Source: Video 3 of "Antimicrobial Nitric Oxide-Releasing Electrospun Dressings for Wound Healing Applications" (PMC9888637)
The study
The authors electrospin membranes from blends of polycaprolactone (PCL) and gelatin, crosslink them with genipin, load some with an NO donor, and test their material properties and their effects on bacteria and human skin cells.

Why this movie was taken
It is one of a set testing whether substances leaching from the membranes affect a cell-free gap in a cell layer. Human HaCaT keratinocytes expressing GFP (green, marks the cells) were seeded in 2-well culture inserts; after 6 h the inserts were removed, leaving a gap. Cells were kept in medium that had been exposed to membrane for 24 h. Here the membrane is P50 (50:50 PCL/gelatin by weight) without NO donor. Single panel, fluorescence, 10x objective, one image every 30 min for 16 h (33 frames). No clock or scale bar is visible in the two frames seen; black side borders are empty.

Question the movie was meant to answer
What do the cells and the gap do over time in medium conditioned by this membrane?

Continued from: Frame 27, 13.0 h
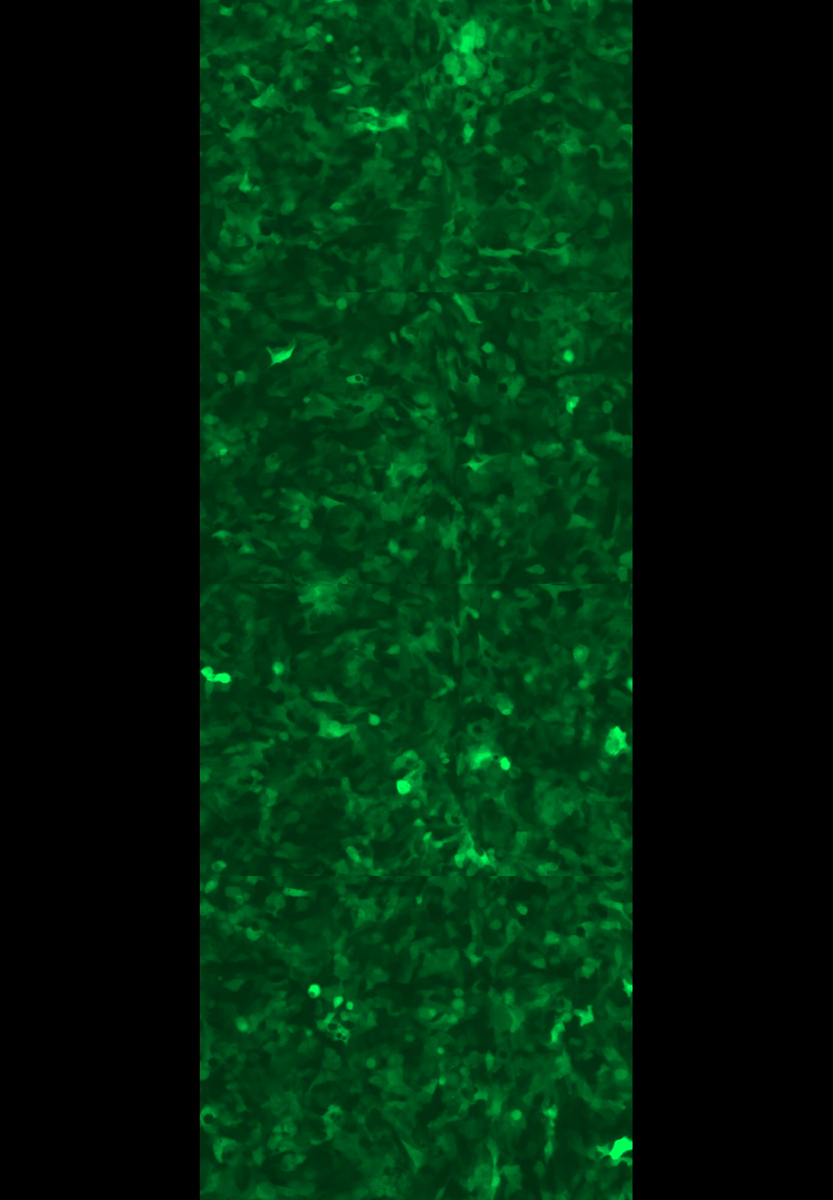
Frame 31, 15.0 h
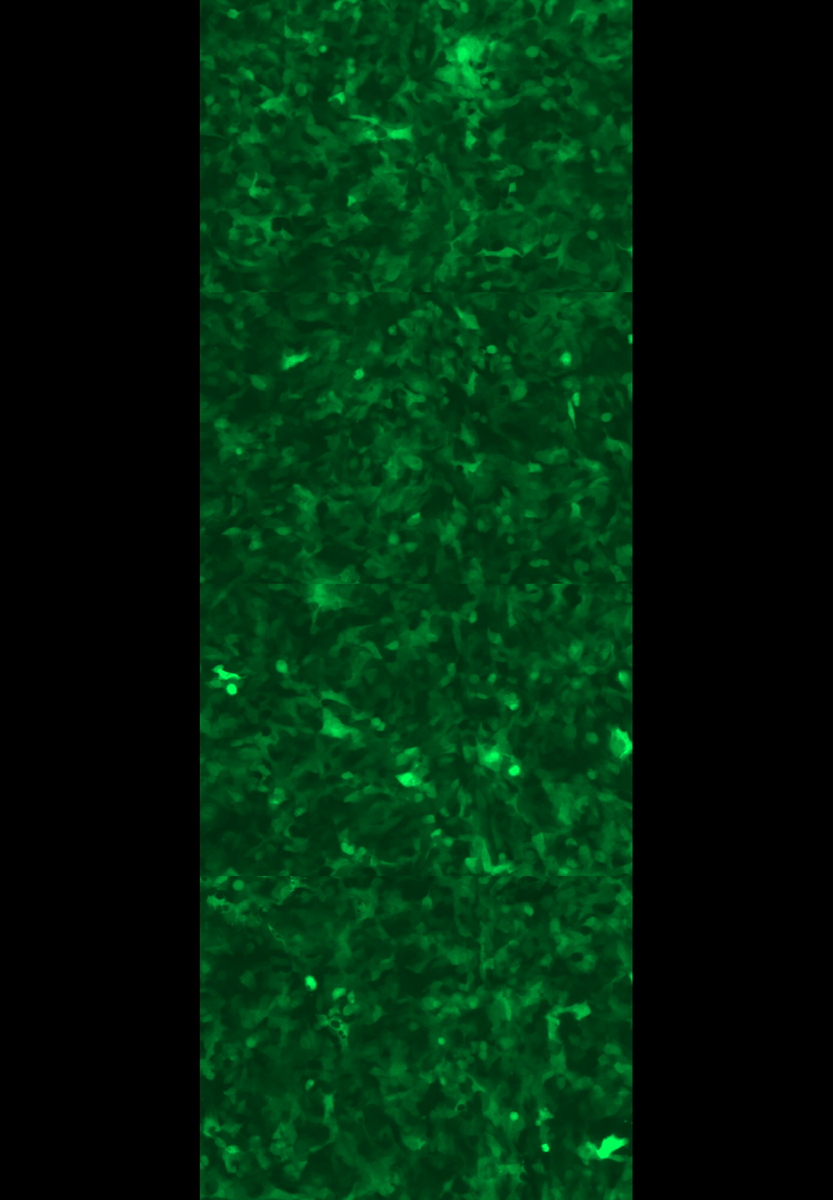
The layer stays closed and has largely stopped converging, moving from gap filling to settling as one epithelium. Most marked cells now move less than about a cell width in 2 h, though rows far from the seam in the bulging sheet still creep inward, so compaction continues weakly. This strengthens the case for contact inhibition or crowding. Between 14 and 15 h, many rows of the partner sheet instead edge back from the seam, so the two sides no longer push equally. The far rows of both sheets do not move together, so stage drift alone cannot explain this. The sheets are probably now mechanically coupled, perhaps through new cadherin junctions. Elongated cells still lie along parts of the seam.

The bright sphere that had stayed round since the first frame re-spreads as a single angular cell between 13.0 and 14.5 h, so it was a living, unspread cell rather than a mitotic or dying one. Nearby, the cell that rounded up beside the seam becomes two adjoining bodies by 14.5 h, and a round cell in the partner sheet also becomes a pair; both are probably divisions. Deep in the bulging sheet, an elongated cell rounds up at 13.5 h, then breaks into specks, probably by apoptosis. The layer does not reopen around it.

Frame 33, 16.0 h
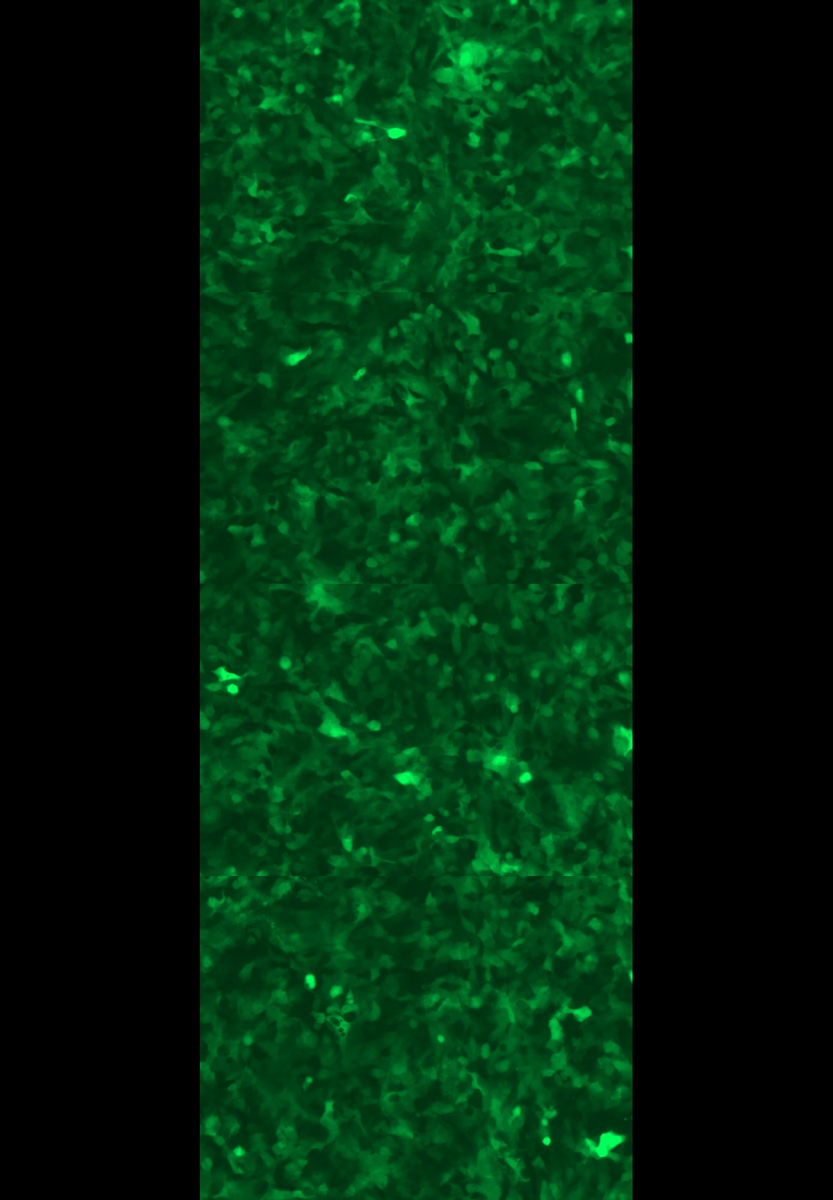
The closed layer holds and continues settling as one epithelium, without reopening or piling up visibly along the seam. Cells move little in this hour, and the inward creep of the far rows has all but stopped. In its place the sheets ease slightly away from each other: most rows of the partner sheet, and rows of the other sheet nearest the seam, drift back from it at roughly an eighth to a sixth of the earlier closing speed. The compacted layer is probably relaxing once contact inhibition or crowding has removed the inward drive, and the intact seam means the cells there are stretched rather than separated. Near the last-closed stretch, a bright sphere and its neighbour drift slowly the same way, consistent with local mechanical coupling.

The seam itself is remodelling: a thin strand along it becomes less distinct, and an angular, elongated cell group shortens into a broader cluster. These cells are probably losing their migratory shape and rearranging.

In one sheet, an elongated bright cell abruptly contracts into a compact body by 16.0 h; re-spreading, mitosis or death remain possible. I see no new clear division. P50-conditioned medium thus permits closure with only scattered probable deaths, but a control is needed to judge speed.

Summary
Two HaCaT sheets close a cell-free gap mainly by collective migration. In other keratinocyte work, leader cells with raised Rac1 activity protrude into open space and pull followers along through cell-cell contacts [PMC6764804]. Here, the sheets advanced slowly from 0 to 2 h, then at about a tenth of the starting width per hour. Rows behind the edge already drifted toward the gap by 1 to 2 h; in the bulging sheet deep rows mostly moved at about half to two-thirds of front speed at first, three-quarters or more by 4 to 6 h, and fully matched it by 8 h, so motion probably spread rearward. At least eight probable divisions appeared (3.0, 4.5, 6.5, 7.5 and 14.5 h), too few to explain closure. The sheets met at the originally narrowest end by 9.5 to 10 h, bridged other stretches by 11 h, and formed a continuous layer by about 13 h. Cells near the seam slowed first, probably through contact inhibition or crowding; by 15 to 16 h inward motion had almost ceased and the sheets eased slightly apart without the seam opening. Scattered cells fragmented, probably by apoptosis, without reopening the layer.

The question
The movie answers clearly what cells and gap do: in P50-conditioned medium, both sheets migrate and close the gap. It is wide at 0 h, about a quarter narrower at 4 h, half its width by 6 h, reduced to a slit and pocket with one end closed at 10 h, without clear open area at 13 h, and still closed at 16 h. Very thin cells make the exact closure time uncertain. Whether leachates alter closure is answered only partly: they do not prevent migration or division or cause visible widespread death. Companion movies from the paper, whose conditions could not be identified here, reach half width at about 5 to 8 h, and this one falls inside that spread; but a modest slowing or speeding needs identified unconditioned-medium controls and replicates. GFP alone cannot measure viability or separate migration fully from proliferation. Nothing here tests NO.

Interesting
1. Motion spreads rearward, slowing later spreads from the seam, and a weak recoil follows. Mechanical coupling could carry all three. I am confident of the pattern from tracked motion, though least of the small recoil, and not of the cause. E-cadherin blockade and traction-force microscopy would test it.

2. Closure is uneven: one sheet leads for hours, and at the wide pocket both sheets slow to half speed or less from about 7.5 to 9.5 h, then recover. A moving illumination edge crosses that area at the time, so a local disturbance of the medium is one possibility; local density or margin shape are others. The slowing is clear, its cause unknown. Steady illumination, nuclear counts and replicate gaps would separate these.

3. A cell deep in one sheet persists through all 16 h with GFP-free cavities: one large ring at 0 h, subdividing into several by 6 h. Similar cavities come and go in other cells. They could be vacuoles, or engulfed unlabelled neighbours. I am sure of the cavities, unsure of their nature. Confocal imaging with membrane, lysosome and caspase markers would distinguish these. Presence at 0 h argues against a slow medium effect.

4. One bright cell stays round for about 13 h, then spreads inside the closed layer. Roundness alone therefore did not mean death. Late attachment could explain it; a viability dye would test it.

